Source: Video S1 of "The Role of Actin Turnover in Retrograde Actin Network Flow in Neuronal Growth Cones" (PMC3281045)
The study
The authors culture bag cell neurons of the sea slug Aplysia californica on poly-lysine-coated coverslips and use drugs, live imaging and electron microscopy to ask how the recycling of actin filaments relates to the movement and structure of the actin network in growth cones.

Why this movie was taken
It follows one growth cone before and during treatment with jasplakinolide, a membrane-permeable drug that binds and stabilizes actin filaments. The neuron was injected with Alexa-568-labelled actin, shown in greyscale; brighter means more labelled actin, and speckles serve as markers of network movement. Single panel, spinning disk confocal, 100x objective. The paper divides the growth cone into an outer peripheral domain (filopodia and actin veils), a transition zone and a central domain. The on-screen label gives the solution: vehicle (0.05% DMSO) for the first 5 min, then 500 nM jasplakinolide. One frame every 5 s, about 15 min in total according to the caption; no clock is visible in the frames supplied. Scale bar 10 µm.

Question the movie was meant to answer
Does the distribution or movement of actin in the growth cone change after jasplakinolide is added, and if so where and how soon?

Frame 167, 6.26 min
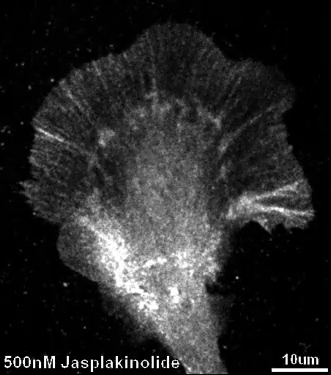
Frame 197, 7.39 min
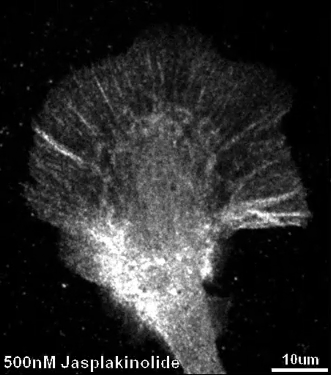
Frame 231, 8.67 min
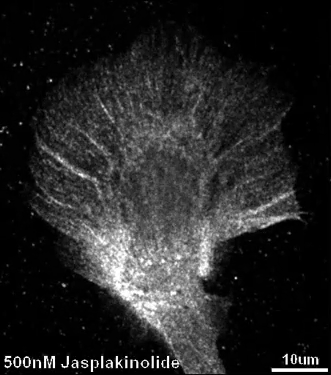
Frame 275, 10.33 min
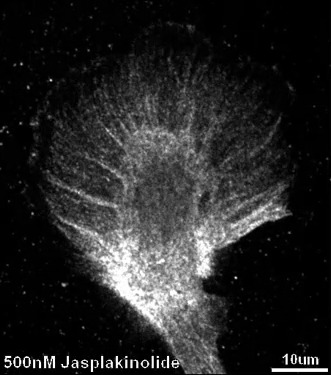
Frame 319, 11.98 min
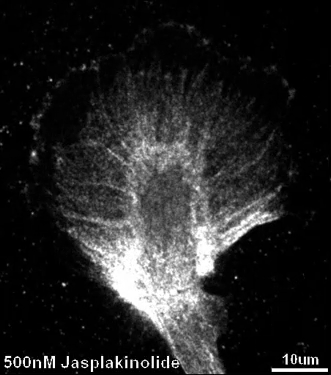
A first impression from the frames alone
The apical flow plateau equals the flow left after myosin II block, so residual withdrawal may not be myosin-driven. Apical and right-hand flow falls from 5-6 µm/min to about 1.0-1.4 and levels off between about 13.9 and 15.0 min. According to the notes, the study's blebbistatin-plus-jasplakinolide growth cone settles at about 1-1.5 µm/min. If myosin II were the main motor for the late apical flow, the two plateaus should differ. Agreement suggests either that myosin II contributes little at the apex by then, or that another process sets the floor, such as membrane tension, viscoelastic recoil of a prestressed network or remaining disassembly. The left flank, still at about 3.5 µm/min, would then be the myosin-dependent part. This cuts against the simple reading that myosin II keeps pulling everywhere. Basis: speeds come from the notes, the interpretation is inference, and it compares one cell with one cell.

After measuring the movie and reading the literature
Equal leftover actin speeds, different edge behaviour
Two drug-treated nerve growth cones end with actin moving inward at about the same slow speed, but with myosin active the network has pulled away from the cell edge and with myosin blocked it still fills in near the edge, so equal speed does not show that myosin has stopped contributing.

What would settle the question, blocking myosin after the actin network has detached, was not filmed. The driver of the late flow is therefore untested in all three cells, and what follows concerns only whether the finding's argument holds.

The first reader noticed that apical actin in this jasplakinolide-treated growth cone ends at about the same speed as in a cell whose myosin II was blocked first, and proposed that myosin no longer matters there.

The match is real for these two cells, one per condition. With unique frames at the captioned 5 s and a tracker checked on known shifts, apical flow falls from about 5.3 to 1.25 µm/min; in Video S3 it falls from about 7.1 in vehicle, and 6.2 in blebbistatin, to 1.37. The right-hand end values match too (1.09 and 1.10). But the left flank has dropped to about 2.0 rather than holding at 3.5, the right side has not levelled off, and the 15-min clock is about 11% short.

The inference fails for three reasons. First, equal speeds coexist with different edge behaviour. In the main cell the apical front leaves the membrane and withdraws at 0.8-1.4 µm/min depending on threshold, leaving little actin behind; in S3 it withdraws at 0.07-0.38 while actin beside it moves at 1.3-1.4, so sparse new actin must still be entering. A brightness-scaled front measure did not separate the cells; I rejected it as unsteady. That one network is pulled and the other pushed is inference. Second, Video S2, the only other jasplakinolide-only cell, ends at about 2.2 µm/min, so the shared floor repeats in 0 of 1 further cell. Third, the paper compares cells: 30.3±16.5% of control (n=5) against 12.8±5.2% with myosin blocked (n=12) at 9 min, with a lower fitted offset. At 19% of vehicle, S3's apex is about 1.3 SD fast for its group; at 24%, the main cell is slightly slow for its own.

Against my reading, the paper's p<0.01 matches an equal-variance test on its summary values (p=0.004), but unequal variances give p=0.076. The floor difference is probable, not secure. Absence of retraction after myosin block is separate support.

Still open: whether the detached network is pulled by working myosin or relaxes from tension stored earlier. Blocking myosin beforehand removes both, so the first reader's proposed late block is the right test.

Verdict: a real match between two example cells; the myosin-free reading is not supported; the source paper plots the wider comparison. Interest is low.

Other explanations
1. Myosin II contributes little at the apex late and a shared passive process sets the floor (the finding). FOR: 1.25 vs 1.37 µm/min at the apex and 1.09 vs 1.10 on the right, one cell each. AGAINST: different edge behaviour, S2 ends at about 2.2, pooled floors 30.3±16.5% (n=5) vs 12.8±5.2% (n=12). About 12%.

2. Viscoelastic recoil of a prestressed network. FOR: a detached network still moving and slowing at 10 min. AGAINST: nothing decisive; blebbistatin beforehand prevents retraction, but it also removes myosin-built prestress. Not testable here. About 20% as the main driver in the main movie.

3. The left flank is the myosin-dependent part. FOR: faster than the apex in every window after 2 min. AGAINST: falls to about 2.0 with no plateau; myosin was not blocked in this cell. Sweeping of a lateral sheet toward the neurite (arrow directions) is an untested alternative. About 15%.

4. Movement of the whole network. FOR: late speed falls smoothly from 1.39 near the apical front to about 0.5 µm/min across the central domain. AGAINST: S3 shows a similar gradient (1.33 to 0.1). A contributor only.

5. Measurement artefact. Drift and tracker bias are excluded as the cause of the match; the clock error is about 11%.

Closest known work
PMC3281045 (opened; the source) is nearest: same drugs, cells and measurement, and it reports unequal floors. What is left as new is small: the chance match of two example cells, the flank difference in one cell, and front speed compared with flow speed in one cell per condition.

PMC5299216 (passages opened), nearest outside paper: in fibroblast lamellipodia jasplakinolide cut retrograde bead speed from 68±29 to 15±13 nm/s, blebbistatin by about 11% (not significant). Same theme, that turnover matters more than myosin. Differs: 3T3 cells, bead assay, 30 min drug, no combined-drug floor in the passages read.

PMC11090405 (not opened; search abstract only): myosin-independent traction from flowing viscoelastic actin in fibroblasts.

From memory, unverified: Medeiros et al. 2006 (source ref. 3), Craig et al. 2012 (membrane tension in the treadmill), Yang et al. 2012 (Arp2/3 and myosin). Title searches did not find the last two; two ids I guessed were not in the open collection.

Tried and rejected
- Temporal-mean subtraction: inflates slow speeds in the synthetic test (0.2 read as 0.35-0.6), dropped. It also made the central domain read about 1 rather than 0.56 µm/min.
- Front tracking scaled to local brightness: unsteady; late speeds main -0.01 to 1.06, S3 0.46 to 0.87, i.e. against my reading. Replaced after seeing the kymographs by absolute thresholds at three levels, so the choice was not blind. At the strictest level the main front is slower (0.79) than its network.
- Whether S2 is a crop of the main or S3 cell: best template correlation 0.35, no positive control, so S2's independence is likely, not proven.
- S2 outermost band at the end reads 0.68 µm/min where actin is depleted and correlation is low (0.45); not used. Taken at face value it would be below S3.
- Single-cell exponential fits: apical offsets 1.30±0.19 (main) and 1.17±0.10 (S3) cannot separate the cells.
- Not possible here: late blebbistatin, laser cuts, more cells per condition.

